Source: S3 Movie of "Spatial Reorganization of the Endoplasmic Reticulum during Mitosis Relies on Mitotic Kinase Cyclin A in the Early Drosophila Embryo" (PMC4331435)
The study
The authors film the ER and DNA in living syncytial Drosophila embryos, where nuclei divide rapidly and in synchrony just beneath the surface without cell boundaries, and test how the ER's organization relates to the cell-cycle machinery.

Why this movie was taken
It is one of the inhibitor experiments. An embryo was microinjected at metaphase of cycle 10 with a mixture of aphidicolin (blocks DNA synthesis) and cycloheximide (blocks protein synthesis), then filmed in cycle 11. Green is Pdi-GFP, a protein of the ER lumen; red is His2Av-RFP, a histone marking DNA in the nuclei. Single merged panel, live single-plane confocal imaging, one frame about every 10 s. The printed clock (h:min:s) runs from about 1 s to about 30 min 5 s. Scale bar 5 µm. The caption cites Fig. 3C, but the text points to Fig. 4C.

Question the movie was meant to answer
How do the ER and the nuclei look and behave over time when both DNA and protein synthesis are inhibited?

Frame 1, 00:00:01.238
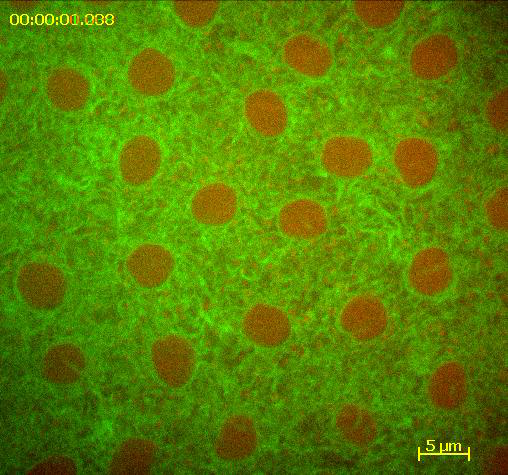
This syncytial embryo houses many nuclei in one shared cytoplasm, each surrounded by an envelope continuous with the ER. Pdi-GFP fills the ER lumen and His2Av-RFP marks chromatin. Normally, cycle 11 takes about ten minutes: nuclei replicate their DNA, newly made mitotic cyclins activate Cdk1, and chromosomes condense. ER membrane then gathers around the spindle and its poles, dispersing again after mitotic exit.

The experiment probes what drives that ER cycle. Cycloheximide should stop cyclins from being replaced after their destruction at the end of mitosis 10, while aphidicolin blocks replication and can trigger the checkpoint that restrains Cdk1. If ER reorganization needs mitotic Cdk activity, it should stall with the nuclei; if it runs on an independent timer, it should proceed anyway.

At present the embryo is in early interphase. Its nuclei, only about 4.3 µm across, have exited mitosis 10; their rounded outlines, a few still creased by a cleft, and nearly even histone signal show decondensed chromatin. Pdi-GFP is excluded from them, consistent with closed envelopes, and marks only a thin rim around many. The remaining ER spreads through the cytoplasm as a fine, irregular network, without the dense spindle-pole accumulations of mitosis. A single frame cannot distinguish ordinary interphase from arrest. The small cytoplasmic histone specks are probably maternal His2Av stored on lipid droplets.

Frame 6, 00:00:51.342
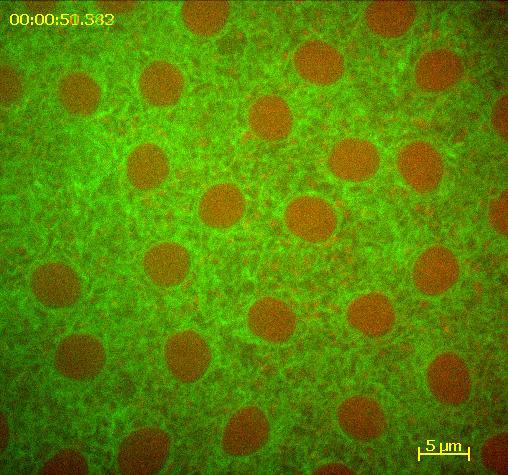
The nuclei are still maturing after mitosis 10, swelling and rounding up inside closed envelopes. Most widen only slightly, a few by up to roughly half a micron, and the clefts that creased a few of them smooth out within the first 20–30 s. Import of proteins and chromatin decompaction probably drive this growth, with envelope membrane supplied by the connected ER. Nuclei settling into the focal plane could exaggerate it. Pre-existing proteins evidently suffice, assuming cycloheximide is already effective.

The ER is losing its coarser strands, which fade between nuclei into a finer, more even network, probably as remnants of its mitotic arrangement disperse. Pdi-GFP does not build up at poles, and histone stays diffuse, so neither shows mitotic entry. An uninjected embryo from the same study passes through the same stage just after mitosis 10.

The nuclear layer also tightens slightly: upper and lower nuclei approach each other by about 1 µm and left-hand nuclei drift toward the right. This suggests flow of the shared cytoplasm, perhaps driven by the actomyosin cortex. All this fits normal early interphase, so arrest remains untested.

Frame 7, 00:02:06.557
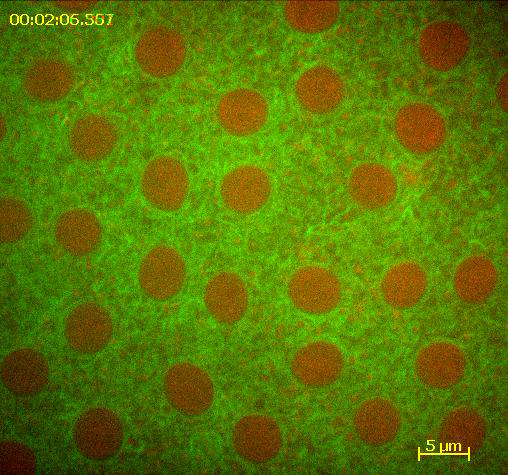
The nuclei remain in interphase, but this frame follows about 75 s without recording and probably shows a different patch of the same nuclear layer. No shift of up to about 25 µm brings the earlier arrangement of nuclei into register with this one, whereas nuclei had drifted only about 1 µm in the preceding 50 s. Streaming would have had to speed up many-fold and then carry nearly every nucleus out of view, so a shift in the imaged region is the simpler explanation. The jump therefore says little about cytoplasmic flow, and individual nuclei cannot be followed across it.

What can be compared is the state of the layer. A similar number of nuclei is in view, none is dividing, and histone remains diffuse inside sharp boundaries that exclude Pdi-GFP. Their average width, about 4.6 µm, is nearly what it was before the break, so any further growth is small.

The ER still forms a fine network with a thin perinuclear rim. A few short strands lie between nuclei, but no paired polar accumulations, so neither ER nor chromatin shows mitotic entry. An unperturbed cycle 11 looks similar this early; the inhibitors' effect remains undecided.

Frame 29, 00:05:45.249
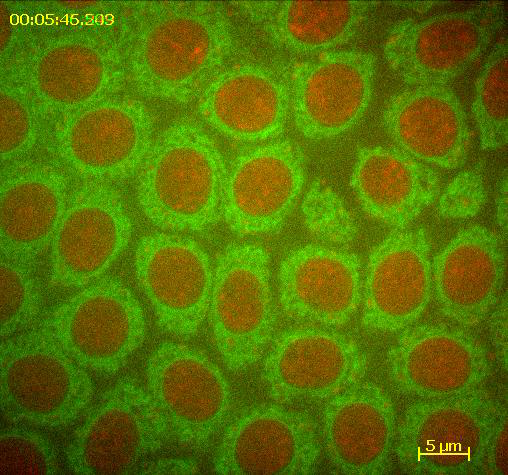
The ER is drawing out of the shared cytoplasm and packing around individual nuclei. From just after 3 min the continuous Pdi-GFP network opens into ER-poor gaps, which are largely established by about 5 min, leaving a thick collar around most nuclei; the upper left lags and opens least. An uninjected cycle 11 embryo from the same study forms the same collars in interphase, about 5 min before its envelopes open, so this is a normal step that the inhibitors have not blocked. In other syncytial embryos the ER is partitioned into units around cortical nuclei, probably organized by centrosomal microtubules. Alternatively, the cortex is bulging into somatic buds, so that this single plane slices separate domes. The two ER islands without a nucleus could then be bud tops, or ER around centrosomes lacking a nucleus in this plane.

Meanwhile the nuclei swell by roughly 0.8 µm on average, and some by 1.3 µm, while moving little and keeping their neighbours. Histone becomes slightly grainier in several nuclei from about 4.5 min, upper right first, perhaps early compaction, but no distinct chromosomes form. Envelopes still exclude Pdi-GFP, and the collars lack consistent paired poles. The ER is therefore reorganizing within interphase, which is not evidence of mitotic entry.

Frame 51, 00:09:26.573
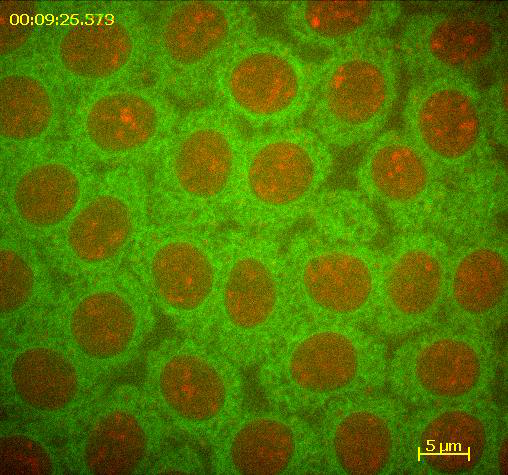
The ER is relaxing back into a shared network while the nuclei stay in interphase. The gaps between Pdi-GFP collars begin to fill from about 6 min, and from about 7.5 min the collars visibly broaden and fuse with their neighbours, most completely on the left, leaving only shrinking gaps. In the uninjected embryo from the same study the gaps instead persist into mitosis, so this reversal, not the packing, is the abnormal event. Its cause may be somatic buds flattening or microtubules loosening their hold on the ER, though a small focus shift could contribute. The two nucleus-free islands widen and merge without revealing a nucleus, which weakens the bud-top reading and favours ER units lacking a nucleus nearby.

Inside the nuclei, the His2Av graininess gathers into bright foci, which spread to most nuclei by about 9 min, often off-centre. These probably mark compacting chromatin, perhaps heterochromatin, but the build-up is much slower than the control's prophase condensation, and resolved chromosomes do not form. Envelopes still exclude Pdi-GFP, no poles accumulate ER, and nuclei widen by a further 0.4 µm or so. Judged from when the collars formed, an unperturbed embryo would be opening its envelopes about now, so interphase delay looks increasingly likely but is not yet proven.

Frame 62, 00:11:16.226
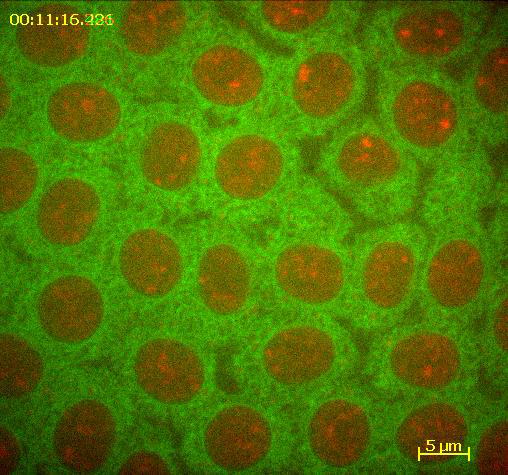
The embryo now looks held in interphase. Its nuclei have stayed intact for more than 11 min, about 8 min after the ER first separated into units, whereas in an uninjected cycle 11 embryo from the same study the envelopes open about 5 min after that step. Too little cyclin–Cdk1 activity probably keeps them there, though this movie cannot separate cyclin loss from checkpoint signalling.

Chromatin continues to compact without resolving into chromosomes. His2Av foci still strengthen overall and are now detectable in most nuclei, most sharply toward the upper right. Individual nuclei vary: a bright cluster at upper left and short strands in a nucleus below it fade, which suggests heterochromatin moving through the focal plane or loosening locally.

The ER keeps merging, most completely on the left and lower left, where gaps nearly vanish. Channels at upper right narrow but still separate neighbouring ER units, so relaxation is uneven.

From about 10 min, the cytoplasm begins to flow leftward with increasing speed. Upper-left nuclei travel about 4 µm but right-hand ones just over 2 µm, so whole-embryo drift alone cannot explain it. Cortical contractility may therefore persist without mitosis.

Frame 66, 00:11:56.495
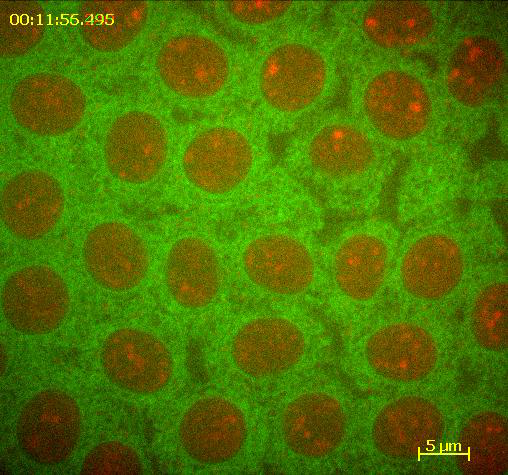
The embryo remains in interphase while its shared cytoplasm keeps streaming leftward and slightly upward. Nuclei on the left travel about 3.5 µm in 40 s and those on the right about 2.3 µm, at fairly steady rates and without changing neighbours. This gradient slightly stretches the nuclear layer along the flow, as expected if cortical actomyosin pulls it or fluid drags it. The motor itself is unlabelled.

The ER continues to merge unevenly. Channels beside several upper nuclei narrow and their collars blend into surrounding membrane, yet the cleft beside the nucleus-free ER unit on the right stays open. That unit still reveals no nucleus, and no paired poles form.

His2Av foci are now present in nearly every nucleus and are at their strongest so far, so chromatin compaction is shared across the layer although no chromosomes resolve. Within a nucleus the foci still change quickly: those in a central nucleus fade and reappear elsewhere near its edge, probably as chromatin moves through the focal plane. Envelopes still exclude Pdi-GFP; a right-hand nucleus rounds up slightly, but general swelling is not clear.

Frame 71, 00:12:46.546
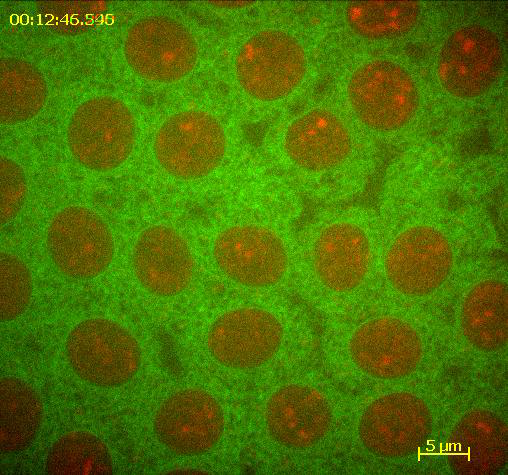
The streaming is losing momentum, and it stalls first on the right. Nuclei there slow almost to a stop, covering only about 1–1.5 µm in 50 s, while those on the left still travel about 3.5 µm at a falling pace. The nuclear layer therefore stretches by about 2 µm along the flow without changing neighbours. Such a decline would fit a cortical contraction relaxing, but its motor is not visible.

The nuclei remain in interphase. Many widen by about 0.1–0.5 µm and several narrow ones round up, perhaps through continued nuclear import. A focal plane closer to their equators could also produce this. Histone foci have stopped strengthening; they sharpen, blur and change shape from nucleus to nucleus without forming chromosomes, suggesting chromatin moving within intact nuclei.

The ER largely holds its shared network. Some upper gaps shrink, but the clefts beside the nucleus-free unit and the lower-left nucleus persist, and paired poles remain absent. With the flow fading, neither ER nor chromatin advances toward mitosis.

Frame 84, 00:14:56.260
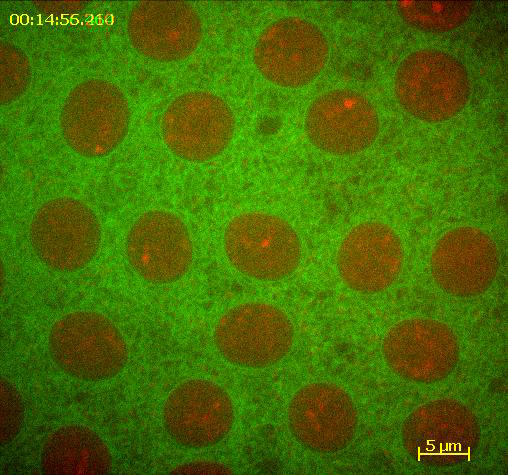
The ER has lost most of its remaining boundaries and now spans the cytoplasm almost continuously. Clefts around the nucleus-free unit close by about 13.5–14 min and the lower-left gap by about 14.5 min; where channels met between two upper nuclei, the gap shrinks to a small round ER-poor pocket. The gaps close even while nuclei spread apart, so crowding cannot explain the merging. Buds flattening or microtubules releasing the ER could, though focus may contribute.

The stall on the right turns into a reversal. Right-hand nuclei move about 3.5–5 µm rightward, while those on the left drift about 1.5 µm left before stopping near 13.75 min. The layer stretches roughly 6 µm and its area grows by about a fifth without changing neighbours, perhaps as the cortex relaxes.

The nuclei remain in interphase; most widen by about 0.2–0.6 µm, several rounding. His2Av foci weaken across the layer, though some persist singly, so the partial chromatin compaction is receding in the same minutes that the last ER boundaries dissolve. At about 15 min, with both changes moving away from mitosis, the case for arrest is stronger.

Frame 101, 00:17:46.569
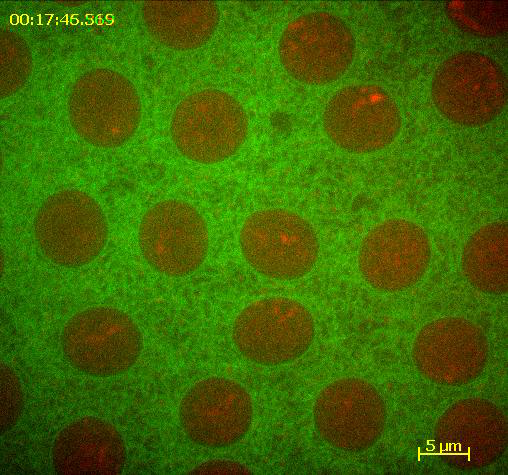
The embryo holds its interphase state to nearly 18 min, about a normal cycle 11 length beyond when division was due. Arrest is now the best reading, though this movie alone cannot show which inhibitor imposes it. Nuclei are still not inert: many widen by about 0.2–0.4 µm, so import through intact envelopes probably continues, drawing on pre-existing proteins.

Their chromatin does not follow a common course. His2Av foci gather into a brighter cluster in one upper-right nucleus and strands appear in a lower-left one, while lower-right nuclei lose theirs. An upper-left focus vanishes and returns within about a minute, favouring chromatin moving through the plane.

The ER stays a continuous fine network without polar accumulations. The ER-poor pocket travels with its neighbours; because it formed where ER channels used to meet, it could be the last remnant of a boundary, or a yolk body or droplet lodged there.

Rightward flow now includes left-hand nuclei, by about 1 µm. Right-hand ones move about 2–3 µm, mostly before 16.5 min, then slow, so stretching is fading, as expected if the cortex relaxes.

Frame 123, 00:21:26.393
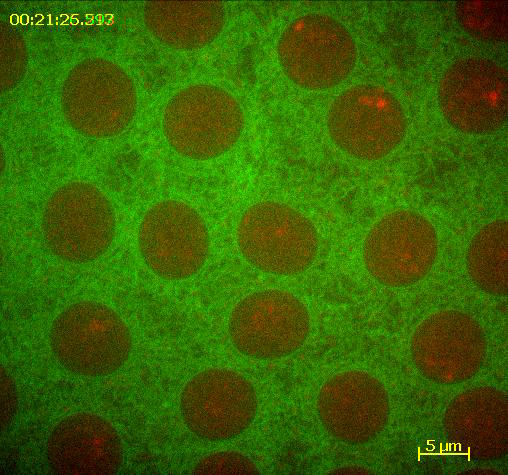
The embryo stays arrested in interphase past 21 min, and its cytoplasmic streaming has largely run down. Most nuclei end within about 1 µm of where they began, keeping their neighbours, so whatever drove the flow is now weak. Growth slows too: nuclei widen by only about 0.2 µm and the flatter ones round up, consistent with slow continued import through closed envelopes.

The ER changes most. From about 19.5–20 min its even network becomes patchier and more fibrous, with diffuse Pdi-GFP-poor areas opening between nuclei, first at upper right. Membrane may be bundling or drawing weakly toward nuclei, though a focus shift could contribute. Earlier work on arrested fly embryos found ER defects only after 15–20 min of arrest (cited in PMC6932760), so this may be a late consequence of the arrest. It forms neither thick collars nor paired poles, so mitotic reorganization remains absent.

His2Av stays nucleus-specific: foci appear near the edges of two upper-right nuclei around 19–19.5 min and in a lower-right nucleus by about 20.3 min, while central foci fade. The brightest cluster shortens but keeps its place on one side of its nucleus, over 1 µm inside the envelope for most of the time, suggesting stable heterochromatin rather than chromatin merely drifting through the plane.

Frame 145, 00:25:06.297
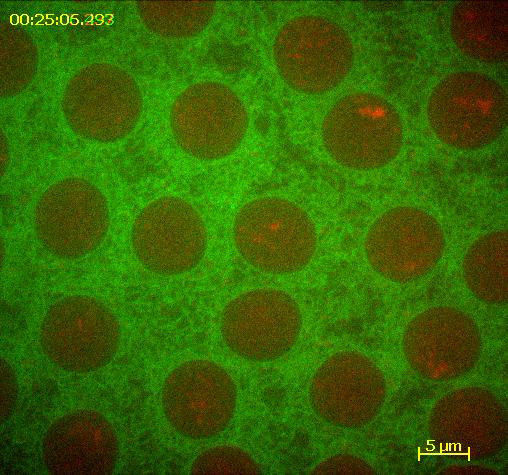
The arrest holds past 25 min, more than twice a normal cycle 11, with no nucleus condensing chromosomes or opening its envelope to Pdi-GFP. Most nuclei shift by about 1 µm or less and a few near the right and lower edges by 1.5–2 µm, so only weak local flow remains. Most nuclei widen by about 0.1–0.35 µm and several narrower ones round up, as continued import or a focal plane nearer their equators would produce.

The ER becomes more unevenly distributed. From about 23–24 min, the diffuse Pdi-GFP-poor areas sharpen into pockets about 1–2 µm across between nuclei, first beside an upper nucleus. Yolk or other organelles may be displacing ER, or its membranes may be clustering; a deeper focus could contribute. No collars or paired poles form.

His2Av foci still follow no common course: one upper-right nucleus loses its edge focus by about 22.5 min, a central nucleus gains foci near 23 min, and the brightest cluster and a lower-right edge focus persist.

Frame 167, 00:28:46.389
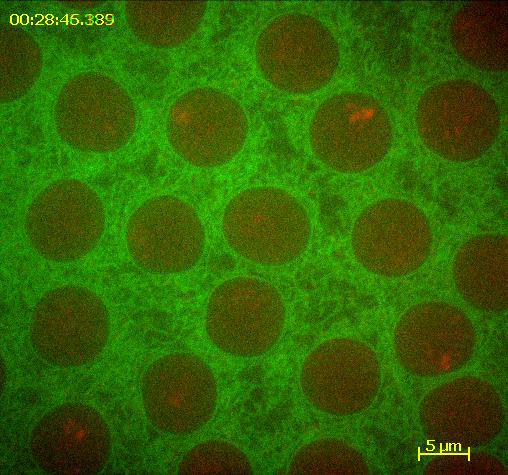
The embryo remains arrested in interphase at nearly 29 min, almost three times a normal cycle 11, with every envelope still excluding Pdi-GFP. Many nuclei widen by another 0.2–0.5 µm, consistent with slow import or a plane nearer their equators. Nuclei along the top and bottom draw up to about 1–1.5 µm toward one another, the upper ones mostly within the first minute and the lower ones over about two, and most also creep leftward, so weak cortical pulling probably persists.

The ER coarsens a little further, most clearly around 28–28.5 min: Pdi-GFP-poor pockets between nuclei spread and are crossed by visible ER strands, while denser membrane stays near the nuclei. Membrane may be bundling or clustering, or organelles may be excluding ER. It builds neither thick collars nor paired poles.

Chromatin still follows no shared schedule. Foci fade in a central nucleus and its far-right neighbour by about 27.5 min, appear in an upper nucleus, and vanish then return at lower left. The brightest cluster persists and only changes shape, so heterochromatin probably shifts without condensing into chromosomes.

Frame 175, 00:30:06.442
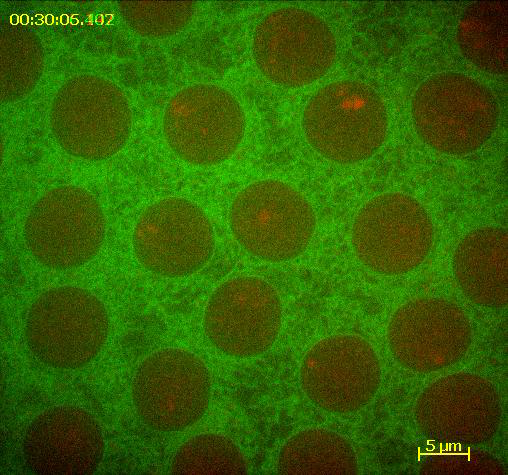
The embryo ends the movie still arrested in interphase, at just over 30 min: every nucleus in view keeps a closed envelope that excludes Pdi-GFP, and no chromosomes form. The ER's coarsening partly reverses. Pockets beside the central and upper nuclei shrink and blur from about 29.3 min, while those lower down and at upper right persist. The coarsening is thus not a one-way bundling of membrane; local membrane movement, drifting organelles or focus could all contribute. Collars and paired poles remain absent.

His2Av foci still turn over nucleus by nucleus: the central nucleus regains one around 29 min, two others gain foci near their edges, and lower-left and lower-right foci fade. The brightest cluster persists. Nuclei shift only about 1 µm in mixed directions, and the flattened central one rounds up.

With synthesis of protein and DNA inhibited, the ER thus remains mobile but never attains mitotic organization, as expected if that requires Cdk1 activation. This movie cannot separate cyclin loss from checkpoint signalling.

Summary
In the syncytial embryo, rising cyclin–Cdk1 activity normally drives nuclei and ER together into each mitosis, so cycle 11 takes about ten minutes. Here both stay in interphase for the full 30 min. At the start, nuclei have left mitosis 10, with diffuse His2Av and closed envelopes in a fine ER network. After an unrecorded 75 s the imaged region apparently changes, so nuclei can be followed only from 2 min onward. They grow throughout, from about 4.3 to 7.6 µm across on average, with a second spurt near 11–15 min and slower growth after; focus may contribute.

From about 3 to 5 min the ER packs into collars around individual nuclei. Gaps refill from about 6 min, and by 15 min the ER is nearly continuous again. It turns patchier after about 20 min, partly reversing at the end. His2Av foci emerge near 4.5 min, spread to nearly every nucleus by about 12 min, then weaken and come and go nucleus by nucleus, without forming chromosomes. The cytoplasm streams from about 10 min, at up to 5 µm/min, then reverses and fades by about 21 min. The nuclear layer spreads by roughly half in area between about 11 and 19 min and later draws partly together, so the arrested embryo remains mechanically active.

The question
With both syntheses inhibited, nuclei stay intact and interphase-like, and the ER never builds mitotic spindle-pole accumulations. The frame at 5:45 shows ER collars inside interphase; those at 12:46, 21:26 and 30:06 show closed envelopes excluding Pdi-GFP, with the ER network shared again. In the study's uninjected embryo, the same collars form in cycle 11 interphase but persist, and about 5 min later chromosomes condense and envelopes open. Collar formation is therefore a normal interphase step; what is lost here is the step into mitosis. The appearance and behaviour are answered clearly. The mechanism is answered only partly: ER and nuclear arrest coincide, as expected if both need mitotic Cdk activity, and no independent mitotic ER timer appears. A companion movie adds weight, because cyclin A injected into embryos arrested this way brings ER to spindle poles and condenses chromosomes. With no single-drug comparison or Cdk1 reporter, this movie itself cannot separate cyclin loss from the replication checkpoint.

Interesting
Nuclei keep enlarging during arrest, to roughly four times their volume at 2 min if they are spherical, whereas the uninjected embryo's cycle 11 nuclei stop near 5 µm when they enter mitosis (assuming equal magnification). Stored proteins and ER membrane may suffice for growth without new protein or replicated DNA. I am confident of the growth, less of its exact course. Z-stacks with an import reporter, with and without importin inhibition, would test this.

ER collars and chromatin compaction both start and then reverse: gaps peak near 5.5 min and foci near 12 min, and both recede by 15 min. This looks like an abandoned approach to mitosis, perhaps with too little residual Cdk activity to complete it, but that is a guess; bud flattening, microtubule release or focus could also dissolve the collars. Two ER units show no nucleus in the plane; in cyclin-depleted embryos centrosomes keep duplicating without mitosis (PMC7608951), so extra centrosomes could organize such units. A Cdk1 sensor, centrosome and microtubule markers imaged in depth, and colcemid would discriminate.

Cytoplasm streams one way, then reverses, while nuclei stay arrested. Cortical contraction may persist or relax without mitosis; irregular cytoplasmic movements also occur in cyclin-depleted, interphase-arrested embryos (PMC7608951). Uneven nuclear speeds make real flow likely, but drift or injection aftermath could add to it. Myosin imaging, Rho-kinase inhibition and buffer-injected controls would test this.

